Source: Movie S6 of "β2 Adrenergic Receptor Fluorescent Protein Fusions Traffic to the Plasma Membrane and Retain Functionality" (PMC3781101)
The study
The authors fuse seven different fluorescent proteins to the carboxyl terminus of the mouse β2 adrenergic receptor (β2AR), a G-protein coupled receptor, and test how each fusion is distributed in cells and responds to ligand. They use OP 6 cells, a mouse olfactory placode line with long axon-like extensions and numerous filopodia and, according to the authors, no β2AR of its own.

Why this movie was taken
It is one of a set of live recordings, one per fusion, of cells given the agonist isoprenaline (10 µM). Here a single living OP 6 cell transiently expresses β2AR::mCherry from a plasmid. Red shows where the tagged receptor is; nothing else is labelled. Single panel, single-plane spinning disk confocal images (60x oil lens, 561 nm excitation), taken every 5 min for 20 min of isoprenaline exposure (5 frames). No clock or scale bar is visible in the frames supplied; it is not stated whether the first frame is just before or just after the drug was added.

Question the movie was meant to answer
Does the distribution of the mCherry-tagged receptor in the cell change during isoprenaline exposure, and if so where and when?

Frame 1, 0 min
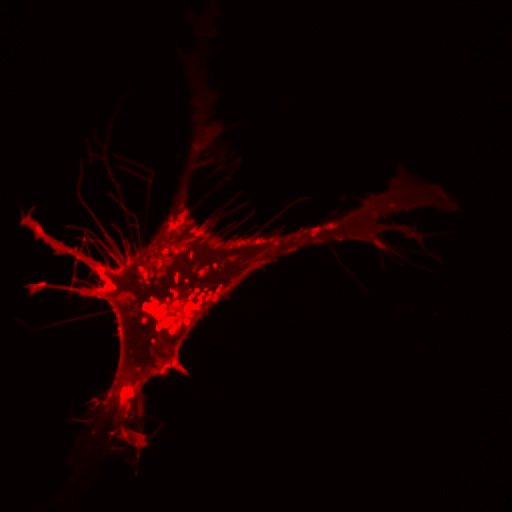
The β2 adrenergic receptor is a seven-pass membrane protein made in the ER, processed in the Golgi and delivered to the cell surface. In other cells, isoprenaline makes it activate Gs and raise cAMP; kinases then phosphorylate its cytoplasmic tail, arrestin binds, and clathrin-coated pits carry it into endosomes, with half the surface receptor gone in about 12 min in HEK293 cells (PMC2569931). It then recycles or goes to lysosomes. mCherry sits on that same tail, where it may mask the terminal PDZ-binding motif that favours recycling. The experiment asks whether agonist shifts this fusion from surface to interior.

At this point the OP 6 cell already holds receptor in two pools. Receptor reaches the plasma membrane, tracing the edge of the cell body, the long processes and even the thin, branched filopodia. A second, large pool lies inside, as a dense central cluster of crowded vesicles with separate puncta scattered around it and toward the process bases. These could be Golgi cargo, endosomes or lysosomes; mCherry resists acid quenching, and in lysosomes it can be cut from its partner yet keep shining (PMC3931630), so part of this signal may no longer report intact receptor. Such large accumulations probably predate the drug: the study's untreated β2AR::GFP cell also carries a central vesicle pool, though a dimmer one. Any new uptake must therefore be judged against this background, and the brightest core of the cluster is saturated, which could hide further gain there.

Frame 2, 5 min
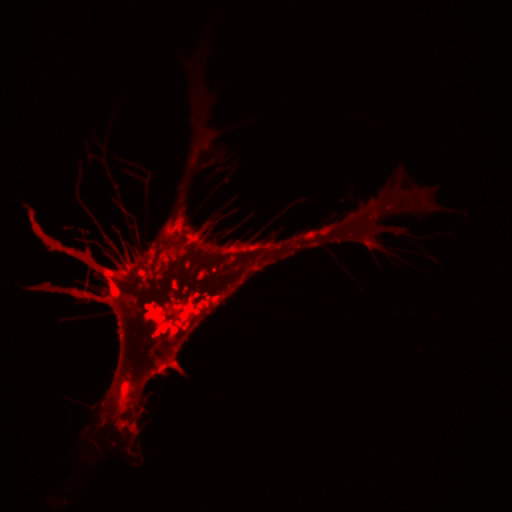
Five minutes on, the receptor has not clearly moved from surface to interior. β2AR::mCherry still traces the cell body margin, the processes and the filopodia, and no new crop of small puncta appears beneath the membrane. The margin of the cell body dims by roughly 15 to 20%, but the cytoplasm beside it and the vesicle pool dim too, while the broad end of the long process does not. Surface loss by uptake should have brightened the interior, so a small focus shift, perhaps with bleaching, explains this better.

The internal pool is reshuffling: the central cluster keeps its place while its vesicles regroup and its middle opens up, and the accumulation in the lower process changes from a rounded mass to a slender one about half as wide. Motors on microtubules probably move these compartments, as they could without drug; the vesicles of the study's untreated β2AR::GFP cell also regroup between frames.

The larger change is in cell shape. The two short processes lose their swollen tips and taper, one long, bent filopodium retracts to about half its length, the broad end of the long process pushes out spikes, and the bright flap on the lower process gives way to curled strands. This is probably actin remodelling; cAMP could influence it, but the untreated GFP cell also loses a process tip and a ruffle, so drug is not required.

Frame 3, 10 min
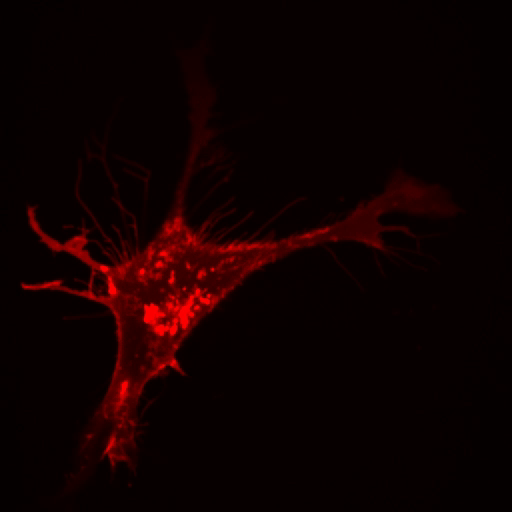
Ten minutes in, the receptor still shows no wholesale move inward: β2AR::mCherry continues to outline the cell body, both short processes and most filopodia, and the cell body margin is as bright as at 5 min. The internal pool is changing more. The central cluster's vesicles draw into three main rounded clumps around a dimmer centre, and those beneath the base of the upward process look rounder and more distinct. This fits endosomes or lysosomes clustering or fusing, perhaps with some newly internalised receptor, but pre-existing compartments could do the same without drug. A few faint puncta now show between the cluster and the lower process; they are candidate new endosomes, too few to establish uptake.

The processes keep remodelling. The long process loses the spikes it had at its broad end and becomes smoother, a short process grows a side flap, and the lower process gains a bright, spiky ruffle. Protrusion and retraction side by side suggest local actin turnover. The ends of the upward and long processes dim by roughly a tenth and the long one also blurs, while the cell body margin holds steady; a focus shift, or process ends lifting, therefore explains this better than bleaching or receptor loss.

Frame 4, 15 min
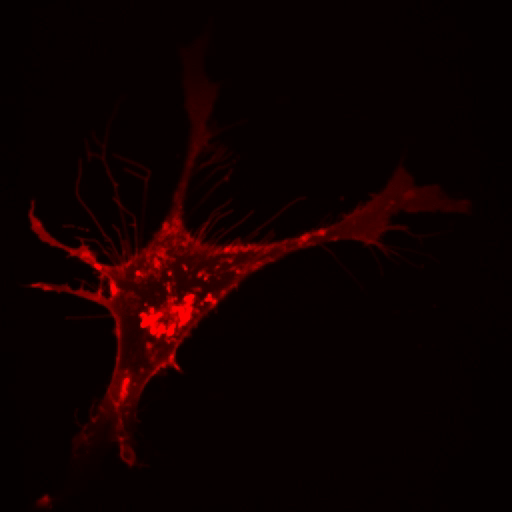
At 15 minutes the receptor still divides between surface and interior much as before. β2AR::mCherry continues along the cell body margin, short processes and filopodia at nearly the same strength, so any net uptake is too small to deplete the surface visibly. Inside, the central cluster consolidates further: its clumps join into a nearly continuous arc with a smoother outline, and the row of separate vesicles that ran from it toward the long process shrinks to a few. Both changes are consistent with endosomes or lysosomes gathering or fusing. The puncta toward the upward process look smaller and less distinct. Between the cluster and the lower process only a few remain, two of them brighter, and a few faint ones appear toward the long process; these candidate endosomes have not built into a clear wave.

The broad end of the long process spreads into sharper corners and brightens again, which argues against lasting receptor loss or bleaching as the cause of its earlier dimming. The outer part of the upward process also broadens and brightens. These ends may be spreading, or the image plane may have moved closer to them.

Elsewhere, the flap on the short process shrinks to a thickening and the lower process swaps its spiky ruffle for a thin strand ending in a loop, perhaps a folded ruffle or a macropinosome forming. Actin turnover probably drives these changes; a drug effect remains unproven.

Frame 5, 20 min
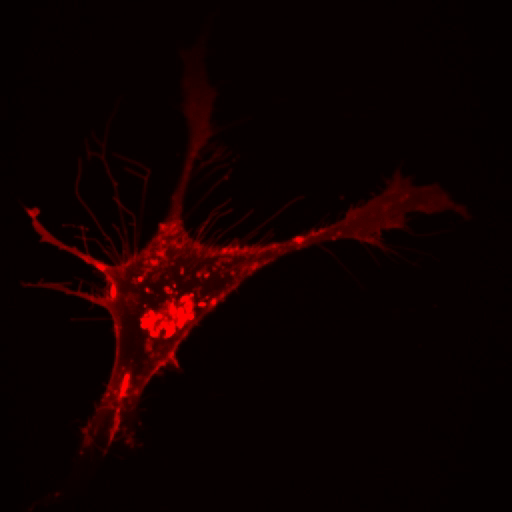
After 20 minutes the cell still keeps β2AR::mCherry in both pools, with no clear net transfer from surface to interior: the receptor still outlines the cell body and filopodia. The central cluster fills in and becomes more compact, while vesicles just above it look rounder and better separated. Endosomes or lysosomes probably continue to gather or fuse, but the saturated core hides whether they gained receptor. Fine puncta are more evident at the base of the lower process and, faintly, between the cluster and the long process. They could be local uptake, though membrane folding or a focus shift could also produce them: the outer part of the upward process keeps brightening while its base has dimmed, as expected if the plane is settling toward the flat, attached ends.

The looped strand has given way to a straight, tapering streak, leaving no obvious large vesicle, so a folded ruffle now seems likelier than a macropinosome. The short processes thin, one gaining a small knob at its tip, and the broad end of the long process regains small spikes, consistent with continuing actin turnover.

The study's β2AR::GFP cell given isoprenaline fills with bright puncta over the same 20 min, whereas the overall number here stays flat. Slow uptake balanced by recycling or delivery remains possible, as do a large older pool hiding modest uptake and a fusion that internalises poorly; this movie cannot separate them.

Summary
Β2AR travels through the ER and Golgi to the plasma membrane. In other cells, isoprenaline activates it there, and arrestin and clathrin then carry it into endosomes for recycling or degradation. From 0 min this OP 6 cell held β2AR::mCherry both along its surface, including filopodia, and in a large internal vesicle pool, probably Golgi, endosomes or lysosomes. The surface pool persisted to 20 min; the cell body margin dimmed by about a fifth in places by 5 min, together with the interior, and then mostly held. The internal vesicles regrouped: the cluster, already nearly continuous at 0 min, opened by 5 min, formed three main clumps at 10 min, an arc at 15 min and a compact mass at 20 min, consistent with motor-driven clustering or fusion. Candidate new puncta near the lower process appeared at 10 min, did not build up by 15 min, and became more evident at its base at 20 min; faint ones also appeared toward the long process from 15 min. Meanwhile the processes gained and lost flaps, spikes and ruffles, probably through actin turnover. Whether isoprenaline caused any of this is unknown.

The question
The movie answers partly. The internal distribution changes: the central cluster ends smoother in outline and slightly tighter than it began, after opening up on the way. No clear net shift from surface to interior appears, because receptor still outlines the cell body, processes and filopodia in all five frames, and the number of puncta in the cell body stays flat. By the same count, the study's β2AR::GFP cell given isoprenaline gains puncta by about half at 15 min, and an untreated GFP cell shows no comparable gain. Modest uptake, or uptake balanced by recycling, remains possible here: the large older pool crowds the view, its core is saturated, and the baseline is uncertain. The outer processes brighten while the base of the upward process dims, so the image plane probably moved, which limits any surface-to-interior comparison. The untreated GFP cell also reshuffles its vesicles and remodels its processes, though less than this cell; with one cell per condition and a different tag, the consolidation cannot be tied to agonist.

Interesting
1. The branched, kinked filopodia beside the upward process keep almost the same shape for 20 min while process ends remodel. They may be adhesion-anchored filopodia or retraction fibres. The stability is clear; the cause is a guess. Imaging F-actin and vinculin, with photobleaching of labelled actin, would test it.

2. The central vesicles regroup, and the row that ran from them toward the long process becomes sparser, mainly between 10 and 15 min. Dynein may gather endosomes or lysosomes, or vesicles may fuse. The regrouping is certain in this plane, but the net tightening is small and could include a focus change; mechanism and drug dependence are unknown. Rab5, Rab11, LAMP1 and Golgi markers, z-stacks, vehicle controls and dynein inhibition would help.

3. The accumulation in the lower process changes from compact to elongated by 5 min and stays aligned with the process. It could be a tubular carrier, vesicles lined up on microtubules, or a membrane fold. Confidence in its nature is low. Faster z-stacks with labelled microtubules, and surface-only receptor labelling, could distinguish these.

